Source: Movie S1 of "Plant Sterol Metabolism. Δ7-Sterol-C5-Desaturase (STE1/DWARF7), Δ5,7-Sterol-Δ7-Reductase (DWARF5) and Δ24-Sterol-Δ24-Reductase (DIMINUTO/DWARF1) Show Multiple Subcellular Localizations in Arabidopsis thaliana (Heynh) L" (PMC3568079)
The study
The authors fuse three enzymes of the late steps of plant sterol synthesis (STE1, DWARF5 and DIM) to yellow fluorescent protein (YFP), express each in the Arabidopsis mutant lacking that enzyme activity, and use confocal microscopy to ask where in the cell each enzyme sits.

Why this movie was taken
It is the live recording for STE1, a sterol C5-desaturase. The plant is a ste1-1 mutant carrying STE1-YFP under the 35S promoter. The paper's imaging was done on leaves of one-week-old seedlings, mainly the lower epidermis, with a 20x water immersion objective. Green is presumably STE1-YFP and red presumably chlorophyll autofluorescence (chloroplasts); the caption names only the YFP signal, and no added dye is mentioned for this movie. Single merged panel, 49 frames, scale bar 75 µm. Frame interval and any change of focal plane are not stated. The lower part of the last frame is black, probably an unfinished scan.

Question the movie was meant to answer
How is the STE1-YFP signal distributed within leaf cells, and does that distribution change over time?

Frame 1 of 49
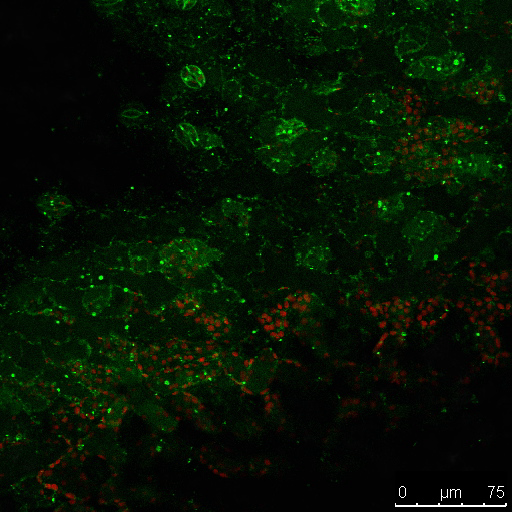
The leaf here makes its membrane sterols through a chain of enzymes, one of which, STE1, puts the C5 double bond into the sterol ring. Sterol desaturases of this kind are membrane proteins that draw electrons from ER-bound partners, so the ER is the expected home. The ste1-1 mutant lacks this activity, and the 35S promoter supplies STE1-YFP instead, probably above native levels. The recording asks which compartments hold the enzyme and whether they move or exchange it.

The optical section cuts obliquely through the leaf: paired guard cells mark the epidermis, while cells packed with chloroplasts mark mesophyll beneath. STE1-YFP already occupies at least two kinds of structure. It forms a faint, patchy mesh and thin lines along cell margins, consistent with ER in the cytoplasm squeezed between vacuole and wall. It also concentrates in bright round bodies, roughly 1 to 4 µm across, some with dimmer centres, as if the enzyme coats their surface. These could be lipid droplets, since other sterol enzymes reside there, but ER aggregates from overexpression or other vesicles remain possible without a second marker. The chloroplasts are largely free of YFP. Guard cell outlines are bright too, though wall autofluorescence may contribute. One frame cannot yet show movement.

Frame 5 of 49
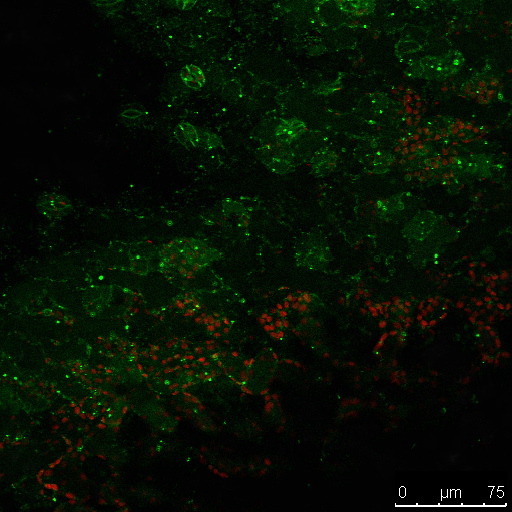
The cells are moving a minority of their STE1-YFP-bearing bodies while most stay put. In the pavement cell region above a chloroplast-rich cell, one ring-shaped body, about 4 µm across, barely moves at first, then jumps and ends roughly 9 µm away, with its dim centre intact. A smaller compact body in a pale pavement cell beside the upper mesophyll travels about 11 µm over the same frames. Nearby bright bodies, guard cells and mesophyll chloroplasts hold their places, so this is not whole-leaf drift. Such stop-and-go travel probably reflects myosin carrying cargo along actin, or cytoplasmic streaming, though neither is labelled here.

The persistent ring supports enzyme on the surface around a YFP-poor core, as expected for a lipid droplet, though a vesicle or small vacuole would look similar. Several other bodies now look more ring-like or fainter, which a small focus change could cause. One elongated body separates into two, the smaller ending about 4 to 5 µm from its partner. Two touching bodies pulling apart explain that better than focus does, but fission is not shown. The finer mesh and puncta also shift in detail, but STE1-YFP still occupies both mesh and bodies. Its overall dimming, by about an eighth, may be bleaching or focus.

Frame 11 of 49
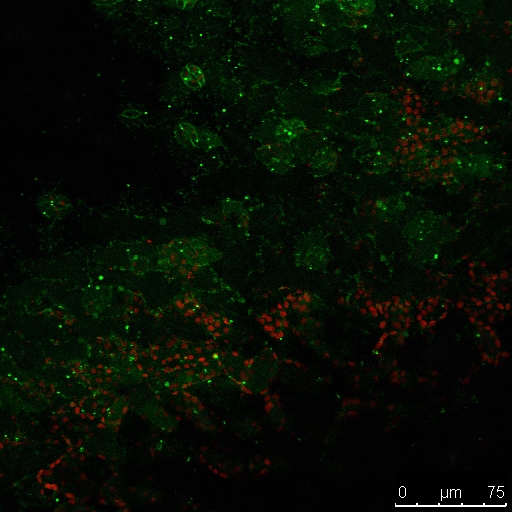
The cells keep moving their STE1-YFP bodies individually. The ring-shaped body noted earlier travels about 4 to 5 µm further, mostly in the first few frames, then nearly stops. A second body, at the margin of a cell below it, creeps about 3 µm along the edge, mainly late in the interval. Guard cells and chloroplasts hold position, so local transport in the thin cytoplasm still fits, with an actin-myosin motor probable but unseen.

The first body looks compact partway through, then becomes a fainter, wider ring with a central dot. This suggests it shifted in depth, and it weakens my earlier reading of rings as a surface coat, since a defocused round body can look the same. In the pair noted earlier, the lower body fades out where it stood while its partner barely moves. They did not rejoin, so the lower one probably left the optical plane, which settles nothing about fission. A body among mesophyll chloroplasts brightens; it probably entered the plane, and overlap there does not place STE1 in plastids. The enzyme still occupies mesh and bodies, with no clear exchange between them.

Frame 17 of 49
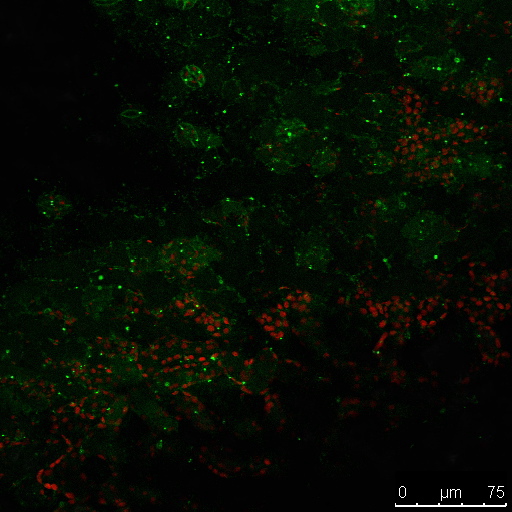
The ring-shaped traveller noted earlier now rests, but the cells as a whole keep about the same small share of STE1-YFP bodies moving, roughly one in seven over these six frames, while the finer puncta and mesh rearrange in the thin cytoplasm. The resting ring fades almost to nothing, more likely leaving the optical plane than losing enzyme. A neighbour at the margin of the cell below changes from a small ring to a compact bright body over a few frames with little sideways movement, while a faint ring nearby dims. Small depth shifts explain these opposite changes better than enzyme loading, so a ring outline alone still cannot identify a lipid droplet.

Other bodies move on their own schedules. The compact body in the pale pavement cell, which had run more than 11 µm, slows to a near halt, whereas a few bodies elsewhere cover about 4 to 7 µm. The paired bright dots in one stoma barely move, so those bodies are probably tethered or confined. STE1 still occupies mesh and bodies, slightly dimmer overall, with no visible exchange between them.

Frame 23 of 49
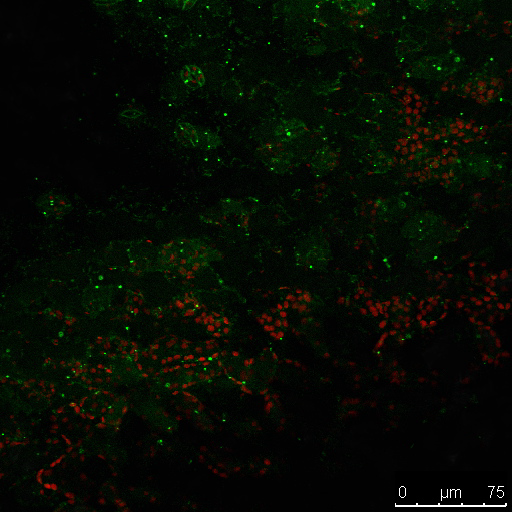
The cells still shuttle STE1-YFP bodies over short distances, but the main change is in which part of each body is sectioned. In the pavement cell layer over the mesophyll, one small body moves about 3 to 4 µm, brightens into a compact spot midway, then stays nearly still while turning into a dimmer ring about 3 to 4 µm wide. Another body close by opens from a compact spot into a ring without travelling, while the small body just beside it brightens.

These opposite changes, together with a narrower stomatal outline elsewhere, fit slight shifts in depth better than enzyme redistribution. They also soften my earlier caution: a hollow shell cut near its cap would look compact and cut through its middle would look ringed, so surface-coated droplets or vesicles remain plausible, though defocus is not excluded.

The paired dots in one stoma remain essentially in place, consistent with confinement. STE1 still occupies both mesh and bodies, with the finer mesh fainter, perhaps from bleaching or focus.

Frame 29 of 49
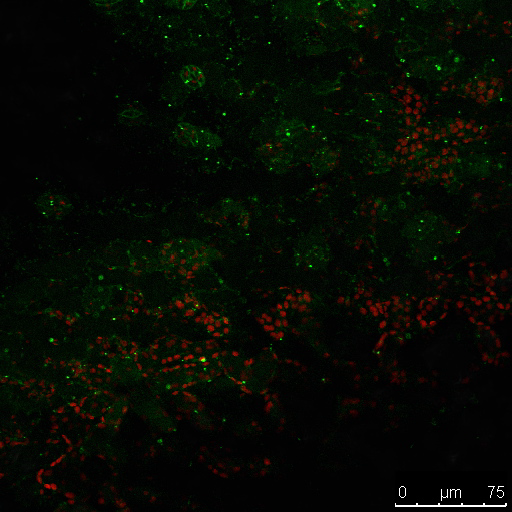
The cells are again moving several STE1-YFP bodies independently. Above the chloroplast-packed mesophyll, a small body barely moves at first, then covers about 11 µm in one continuous run that speeds up, peaks near 5 µm per frame and slows again. A nearby ring-shaped body shifts about 7 to 8 µm in a different direction, crosses a pair of chloroplasts and becomes more compact beyond them. Because neighbouring chloroplasts stay in place, this is movement within the cytoplasm. A rest followed by a single run suits actin-myosin transport, in which leaf lipid droplets are known to move along actin and sometimes pause (PMC10940516), though streaming remains possible.

Another bright body slides about 4 to 5 µm along a row of chloroplasts and ends overlapping one. It probably lies against the chloroplast, in the thin cytoplasm between it and the vacuole or wall. Overlap in an optical section shows neither entry of the enzyme nor a membrane contact.

Other bodies fade or become dim rings without travelling, again consistent with depth changes. The paired dots in one stoma stay put, and STE1 still occupies both bodies and faint mesh.

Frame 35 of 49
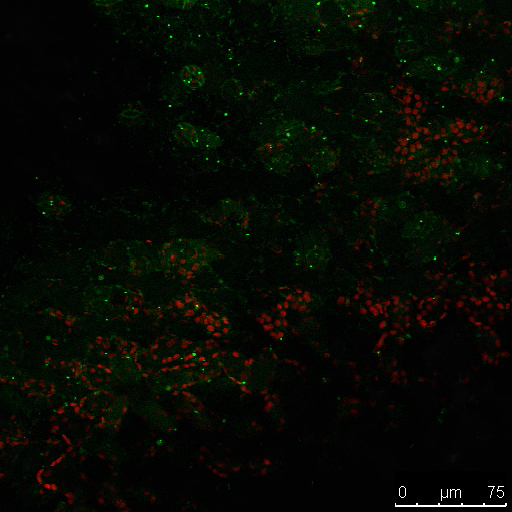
The cell's transport machinery is moving individual STE1-YFP bodies on separate schedules. The longest run belongs to the compact body in the pale pavement cell beside the upper mesophyll: after staying almost still it sets off again and covers about 11 µm in its earlier direction. The bright body that overlapped a chloroplast also waits for the first few frames, then moves off for about 7 µm and slows again, leaving the chloroplast row in place. Its departure with YFP still bright supports passing proximity in the thin cytoplasm, rather than enzyme entering the plastid or a lasting attachment. A smaller body in a cell above does the reverse: it covers about 5 µm early, then stops. A current sweeping all contents together would not give such opposite timing; switching between actin-myosin movement and tethering probably would, although local streaming is not excluded.

Near the cell margin, a compact body drifts about 3 µm and becomes a dimmer ring, while another ring stays in place with a faint central dot. Depth shifts remain the likeliest cause. The paired dots in one stoma still hold position. The mesh is fainter, but STE1 shows no clear transfer between it and the bodies.

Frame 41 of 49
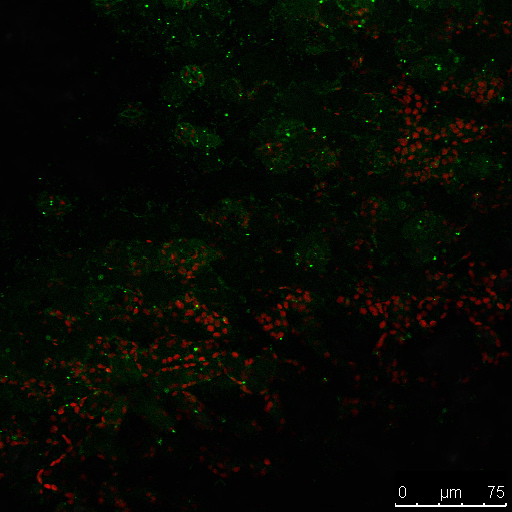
The cells go on carrying a minority of STE1-YFP bodies while most stay still, about the same balance as before, so this is not a pause in transport. In the epidermis high in the leaf, one compact body runs about 10 µm and spreads into a dim disc as it goes, probably leaving the optical plane, and another covers about 8 µm and becomes more compact. Their neighbours do not follow, which again suits individual actin-myosin transport better than a shared current. The bright body beside the chloroplast row slows instead, creeping only about 3 to 4 µm away from it. It looks larger and brighter midway, then smaller again, so passage through the optical plane is likelier than enzyme loading and release. A small body near one stoma shifts about 2 µm.

One body overlaps a mesophyll chloroplast throughout, unlike the one that left earlier. The cell may hold it against the chloroplast, but neither contact nor entry is resolved.

In the pavement cell region, a ring with a central dot also persists almost unchanged. That steadiness makes a transient focus artefact less likely, though its identity, droplet or vesicle, stays open. STE1 remains in bodies and a faint mesh, with no visible redistribution between them.

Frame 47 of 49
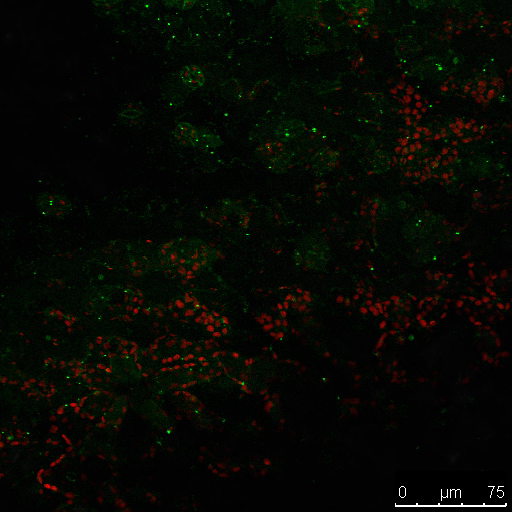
The cells are still carrying single STE1-YFP bodies past stationary chloroplasts. The bright body that left the chloroplast row moves about 8 µm further from it, fastest at first, and then stops. It dims, looks two-lobed, and fades almost to nothing over the last two frames without moving. It may be two bodies held together, but leaving the optical plane explains its fading better than fission or enzyme release, since no nearby mesh brightens. A body lower in the leaf drifts about 3 µm, while the paired dots in one stoma and the chloroplast array hold position.

The body overlapping a mesophyll chloroplast stays there but fades, so tethering remains possible without showing STE1 in the plastid. The ring with a central dot also persists, whereas another ring nearby fades out and a round body near the mesophyll margin becomes clearer, probably through depth changes. STE1 therefore keeps its two-part distribution, mesh plus bodies: the bodies move, but no net shift between the two is visible.

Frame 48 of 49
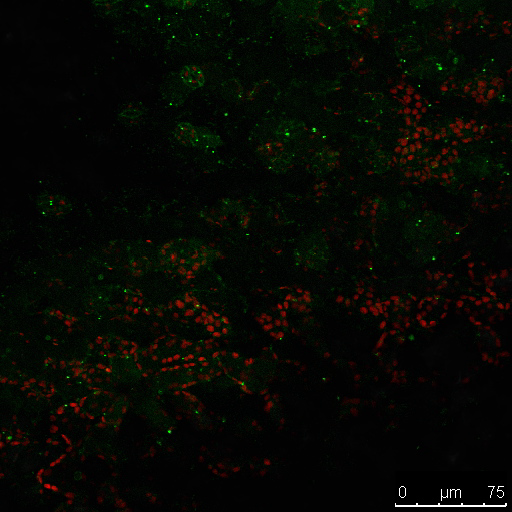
The cells hold nearly all their STE1-YFP bodies in place over this single frame step, while a few small ones shift or cross the optical plane. The ring with a central dot, several other rings and the paired dots in one stoma keep their positions, which again suggests tethering or confinement. A faint ring low in the leaf appears about 4 to 5 µm from its previous place, probably carried through the thin cytoplasm, although one step cannot rule out two different bodies.

The body that had left the chloroplast row and then faded brightens again at the same spot. That supports a brief excursion out of the optical plane rather than loss of its enzyme, although a new arrival there cannot be excluded. Another bright spot lower in the leaf vanishes in the same step, by fast transport or by leaving the section, so I would not count it as a track. The stomatal outline is less distinct, consistent with a small focus shift. The body overlapping a chloroplast remains, and STE1 still occupies both bodies and faint mesh, with no visible exchange between them.

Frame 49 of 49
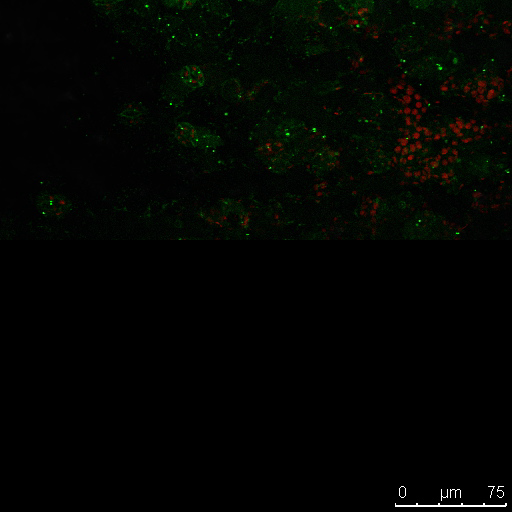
The cells in the scanned upper part of the leaf keep STE1-YFP where it was, with most bright bodies, the paired dots in one stoma, the guard cells and the upper mesophyll chloroplasts holding position. One frame step is too short to show that transport has stopped. The unfinished scan leaves the lower leaf unsampled, so the ring with a central dot there and many bodies among the mesophyll chloroplasts cannot be followed; their absence is not loss of enzyme. A second ring with a central dot, in the upper leaf, is still in place.

Over the movie, STE1 stays in two pools: a faint mesh, probably ER, and round bodies. Most bodies stay within a few micrometres, while a minority pause and travel independently, as actin-myosin transport would produce. The cells relocate these without visibly shifting enzyme between the pools, though slow or balanced exchange would be missed. Lipid droplets remain a plausible identity, but ER aggregates or vesicles do too; a neutral-lipid dye and an ER marker would help separate them. Without a frame interval, transport speeds remain unknown.

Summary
STE1 is a sterol C5-desaturase that adds a double bond in late sterol synthesis, work expected at the ER membrane. In these ste1-1 leaf cells, STE1-YFP occupies a faint mesh and cell-margin lines, probably ER, plus bright round bodies about 1–4 µm across. Lipid droplets, vesicles or overexpression aggregates could all explain the bodies.

No interval is given, so times are frame numbers. Most bodies stay put; over each stretch of four to six frames about 8–17% move more than 2 µm, with no clear fast or slow phase. Those that move do so in stop-and-go runs: about 9 µm for a ring by frame 5, about 11 µm by frame 29, and opposite start–stop timing in two bodies by frame 35. The longest run is about 41 µm, by one compact body in a pale pavement cell, which moves fast in frames 1–5, rests in frames 16–29 and runs again in frames 30–35. Stationary chloroplasts and guard cells show that the whole leaf is not sliding. Actin-myosin transport with intermittent tethering is probable: leaf lipid droplets are known to move along actin with pauses (PMC10940516). Streaming remains possible.

From frames 1 to 47 the mesh falls to a little under half its brightness and stationary bodies to about half, in a smooth decline that suggests YFP bleaching. Chloroplasts also appear where none were visible, including in some guard cells, so the plane probably drifted deeper as well. Frame 49 samples only the upper leaf.

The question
The movie answers it partly. Frame 1 shows most clearly that STE1-YFP is spread over a mesh and round bodies, with chloroplasts largely free of it; the two-part pattern is still recognisable in frames 17, 29 and 47. The positions of a minority of bodies do change, best seen in frames 1–11 and 23–44. Whether enzyme moves between mesh and bodies is not settled. Both pools dim almost in step, which gives no sign of transfer, but the brightest bodies are saturated early, so their true fading is underestimated and slow or balanced exchange would be missed. Organelle identity needs ER and lipid-droplet markers, and speed needs the frame interval.

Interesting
One stoma keeps paired bright bodies nearly still from frame 1 to 49, while some bodies outside it travel. Guard cells may tether or confine them. But a bright body in another stoma creeps about 3 µm between frames 17 and 41, so stillness is not a rule for guard cells. Tracking many stomata with an actin marker, with and without latrunculin B, would test it.

A body in one pavement cell stays in place but changes from compact (frames 1 and 17) to a dimmer, slightly wider disc with a central dot by frame 47. It could be a coated droplet or vesicle, but a body left out of focus by steady drift could look the same, which weakens my frame 41 reading. A second ring with a central dot, about 5 µm wide, keeps its outline from about frame 17 to 49 despite the drift, which fits a real shell better. Confidence remains low. Z-stacks with a neutral-lipid dye would test it.

One body rests over a chloroplast, slides off it around frames 17–22, rests over the next one in the row and leaves (frames 27–35), while another remains over one (frames 41–48). Temporary docking for lipid exchange is a guess; chance overlap along a crowded path is equally possible. Fast 3D imaging with a chloroplast-envelope marker could compare dwell times with chance.

